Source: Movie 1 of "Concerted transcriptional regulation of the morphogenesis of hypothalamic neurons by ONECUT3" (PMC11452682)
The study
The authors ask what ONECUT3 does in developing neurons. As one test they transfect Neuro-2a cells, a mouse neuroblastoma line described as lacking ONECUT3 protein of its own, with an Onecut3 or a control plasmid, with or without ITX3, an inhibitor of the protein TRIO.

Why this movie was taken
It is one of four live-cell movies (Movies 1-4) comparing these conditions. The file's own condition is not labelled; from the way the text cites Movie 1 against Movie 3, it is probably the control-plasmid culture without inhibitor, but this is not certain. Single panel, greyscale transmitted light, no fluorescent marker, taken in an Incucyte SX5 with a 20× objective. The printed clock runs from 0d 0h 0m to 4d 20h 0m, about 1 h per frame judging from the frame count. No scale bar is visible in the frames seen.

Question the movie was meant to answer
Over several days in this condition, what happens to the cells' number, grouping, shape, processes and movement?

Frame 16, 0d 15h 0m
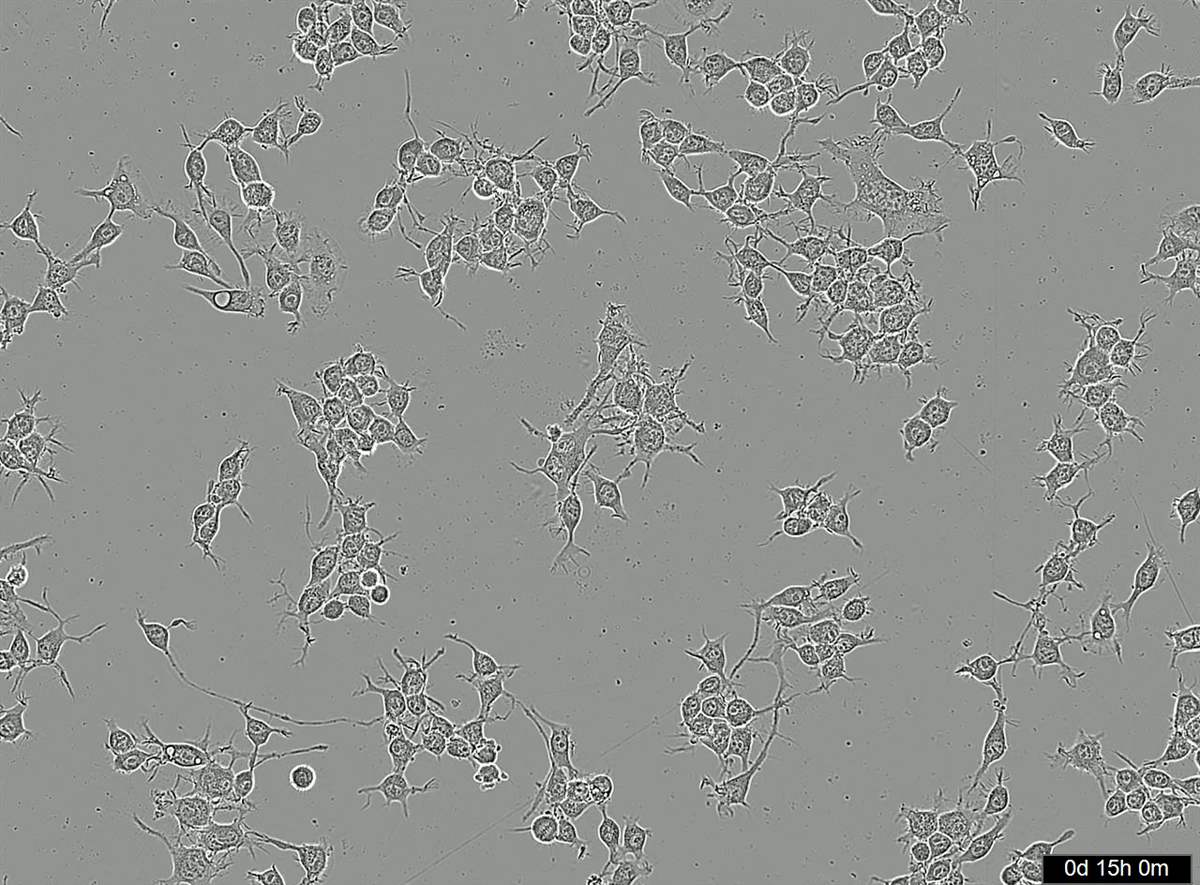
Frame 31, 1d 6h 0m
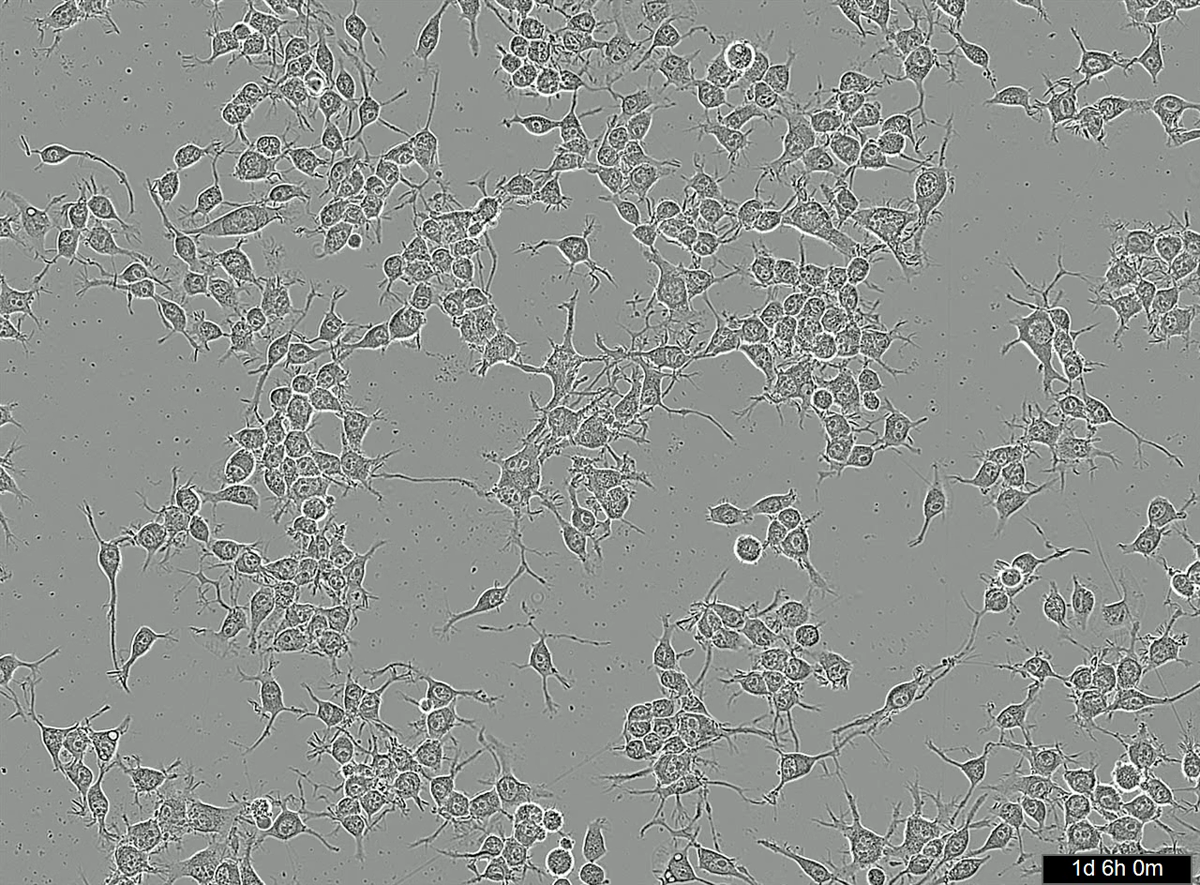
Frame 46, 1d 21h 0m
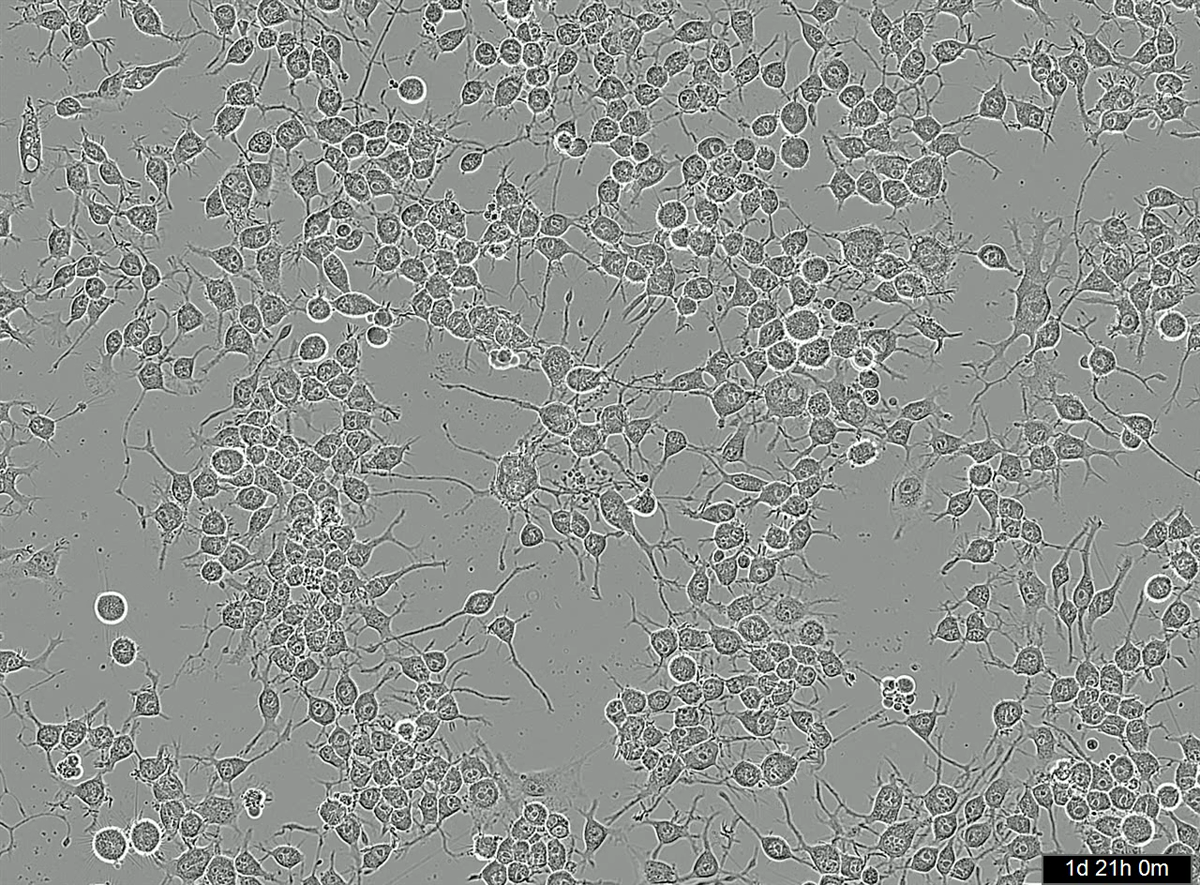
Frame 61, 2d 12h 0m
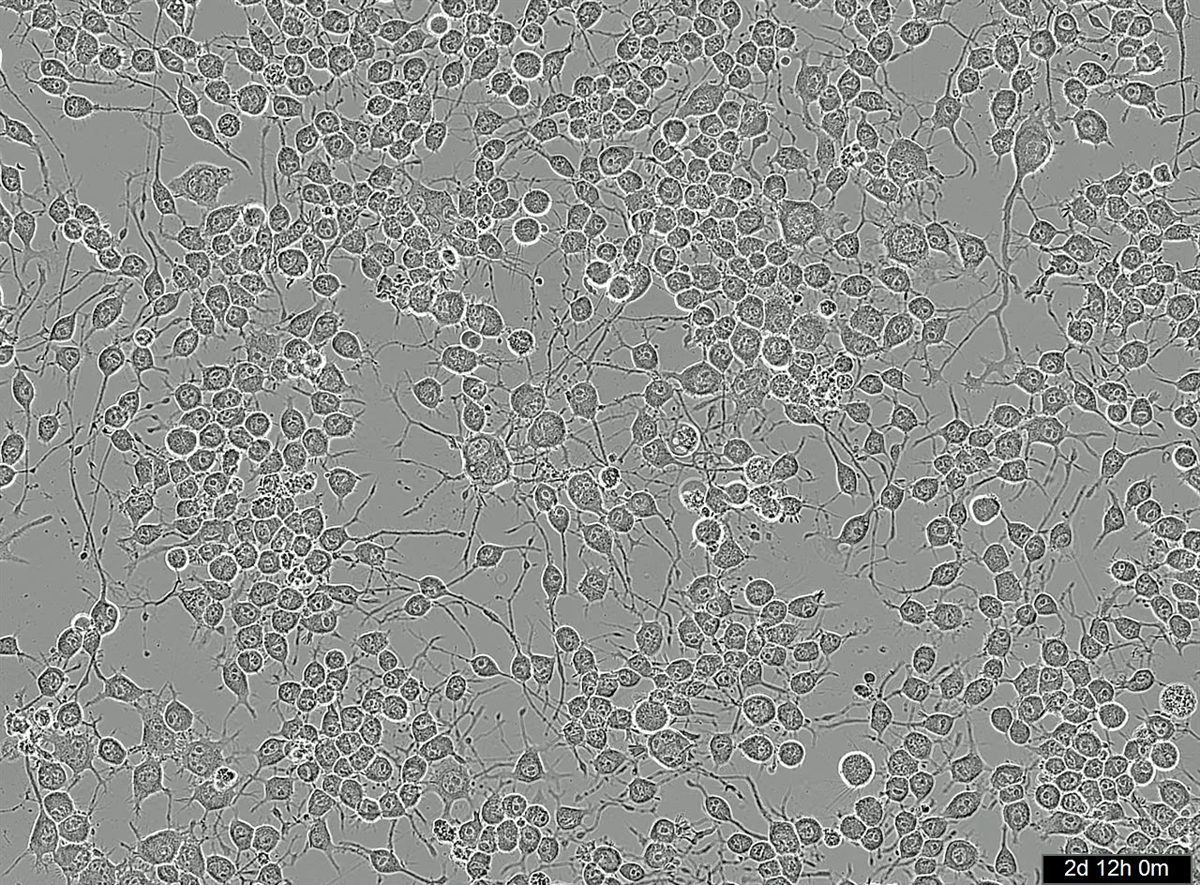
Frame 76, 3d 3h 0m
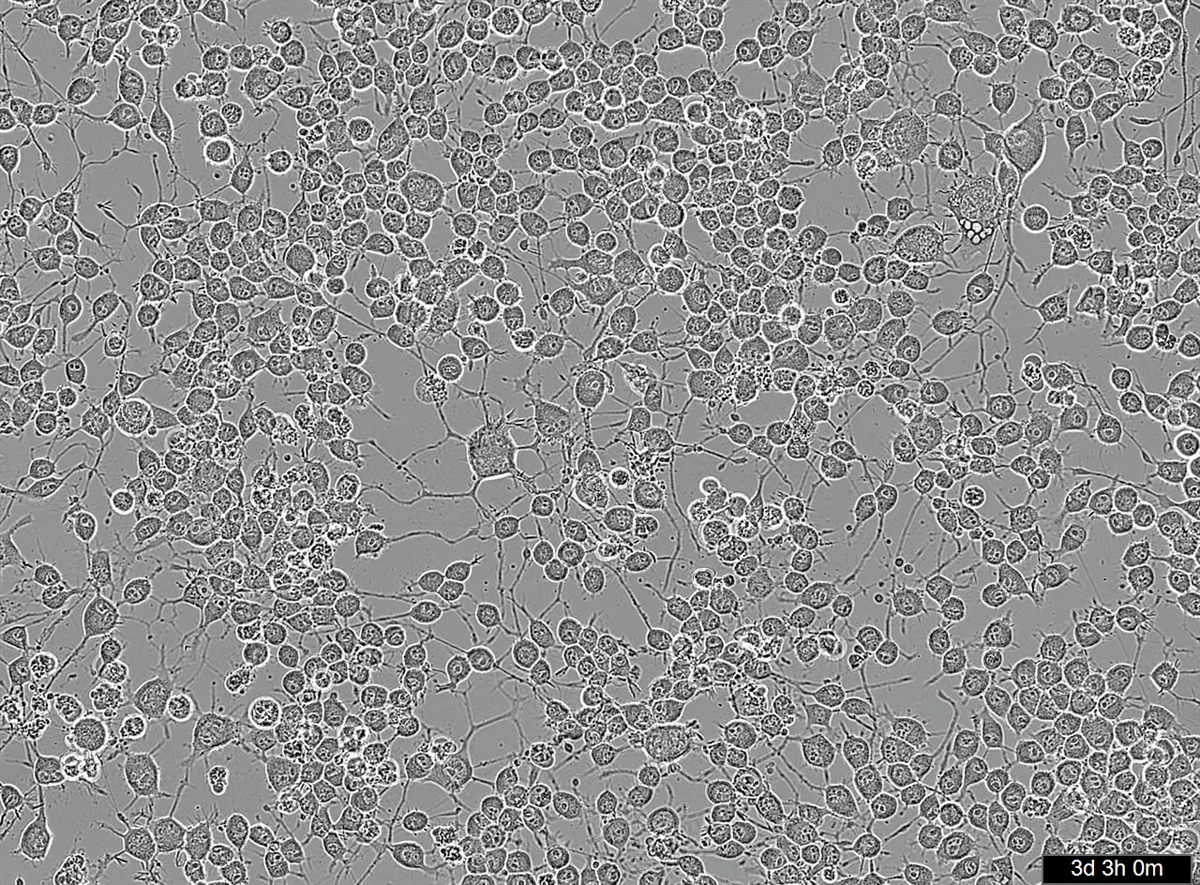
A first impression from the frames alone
Process length changes because the soma moves relative to a fixed tip. Seen: a soma travels about five soma widths from a stationary tip, lengthening its process; a giant's soma later slides about one soma length into its own shaft, shortening it. The same geometry can lengthen or shorten a process. Known: traction and stretch can lengthen neurites. Inference: neurite length in this assay partly reports soma motility and adhesion, and TRIO-Rac signalling could alter the readout by changing migration without changing growth-cone advance.

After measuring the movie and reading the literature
Migrating cell bodies sometimes lengthen their own processes
In three neuroblastoma cells found by eye, one in each of three movies, the cell body moved away from the far end of its process and left a longer thread behind it; in most of the length changes that could be read clearly it was instead the process tip that advanced or pulled back.

What could not be tested comes first: how much of the total length change comes from soma motion, whether this differs between conditions, and whether adhesion, myosin or TRIO-Rac causes it. What follows is geometry in 3 cells, plus an audit by eye.

A neurite can lengthen because its tip moves out or because its cell body moves away. The reader proposed the second. Of the three examples given, one holds. After alignment on immobile dots, the lower-left soma runs along a curved path for about 210 px between frames 12 and 18, while the far end stays within about 20 px. The process grows from about 108 to 310 px, essentially all at the soma end, and later shaft lies on the soma's track. This looks like a trailing process left behind a migrating cell; adhesion is inferred, and some swellings do move.

The same cell limits the claim. From frame 19 to 26 the process shortens from about 388 to 217 px at its tip while the soma shifts only slightly, so the anchor was temporary. The giant moves about one soma length into its shaft, but attached neighbours move too and its tip is lost. The small cell cannot be traced.

The geometry recurs in one cell in each of Movies 2 and 4, found by looking for it. Judging by crystals these are the probable inhibitor movies, so the behaviour is not abolished there. No clear case was found in Movie 3.

Among flagged hourly changes viewed, Movie 1 gave about 15 tip-driven and 1-3 soma-driven of 43; Movie 3 gave about 9 clearly tip-driven and none soma-driven of 24. The rest were errors or uncertain. Against this, the raw automatic split assigned only 0.33 (Movie 1) and 0.37 (Movie 4) of the variance to the tip. I rejected it for segmentation errors, but the population share is therefore unmeasured.

In Figs. 5 and 6 and the text and supplement passages read, the paper reports motility and total neurite length but does not split tip from soma motion; supplementary image pages were not viewed. A TRIO effect through migration is an untested possibility. Crystals in Movies 2 and 4 are a further caution for automatic masks.

The nearest opened paper, on zebrafish olfactory neurons, describes 'retrograde axon extension' from anchored tips (PMC5561127). This is a cell-line instance with later tip release: a long process can sometimes record a cell's path rather than growth-cone advance.

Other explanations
1. Growth-cone advance explains all lengthening: excluded for cell A (1 of 1 measured), but it is the commonest clear mode in the events viewed (about 15 tip vs 1-3 soma in Movie 1; about 9 vs 0 in Movie 3). Probability that tip motion dominates among traceable free processes in Movies 1 and 3, frames 1-45: about 0.65, lowered because the automatic split in Movie 1 went the other way.
2. Stage jump or splice mimics soma motion: excluded by dust registration; <0.02.
3. Elastic stretch rather than added shaft: a free taut fibre should straighten and this one stays curved, but stretch plus adhesion is not excluded; about 0.2.
4. A neighbour's process is joined optically, so the 'tip' is not the cell's own: affects cell A at frames 13-17, yet a free end is visible at 18-20 within about 20 px; about 0.1. Higher for the Movie 2 case.
5. The giant is displaced passively with attached cells: plausible, about 0.5.

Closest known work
PMC5561127 (opened, passages), zebrafish olfactory placode: 'retrograde axon extension', cell bodies move away from axon tips attached to the brain surface, with new material presumed added after initial stretching. Same: lengthening by soma displacement from an anchored tip. Different: in vivo axons, passive lateral soma movement; here a neuroblastoma line in culture, apparently active migration, later tip release. Left as new: only the instance in Neuro-2a (3 cells) and the caution for mask-based readouts.
PMC6400498 (abstract only), C. elegans amphid: dendrite tips are carried away from the cell bodies; same relative-motion geometry, but the tips move.
PMC5544698 (abstract only): neurite elongation by bulk forward translocation, the conventional tip-directed mode.
PMC3522601 (abstract only): soma translocation in cultured Schwann cells; no length split seen in the abstract.
No paper returned by these searches was seen to measure this split in Neuro-2a; most were seen as abstracts only.

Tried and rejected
Automatic soma-end/tip-end split: tip share of variance in length change 0.33 (Movie 1, 95% interval 0.08-0.74; 119 pairs), 0.64 (Movie 3, 0.51-0.76; 93), 0.91 (Movie 2; 101) and 0.37 (Movie 4, 0.07-0.86; 136). Movies 1 and 4 go against tip dominance. Not used: visual audit showed base segmentation flips, and crystals and scratches traced as processes in Movies 2 and 4 (all 20 and 24 of 37 flagged events viewed, not classified). The tracer also failed on cell A, where a crossing cell split the process. My audit is an unblinded count by eye.
Soma linking: median hourly step 8.6 px in Movie 1, 6.3 in Movie 3, 5.7 and 5.1 in Movies 2 and 4. This does not show the higher motility the paper describes for Movie 3, but the detector marked process tips as well as somata and depends on density, so I draw no conclusion.
A link between soma escape and recent division: round cells are nearby before the Movie 1 and Movie 2 cases, but lineage cannot be followed at one frame per hour.
Pixel size is not stated, so lengths are in pixels.

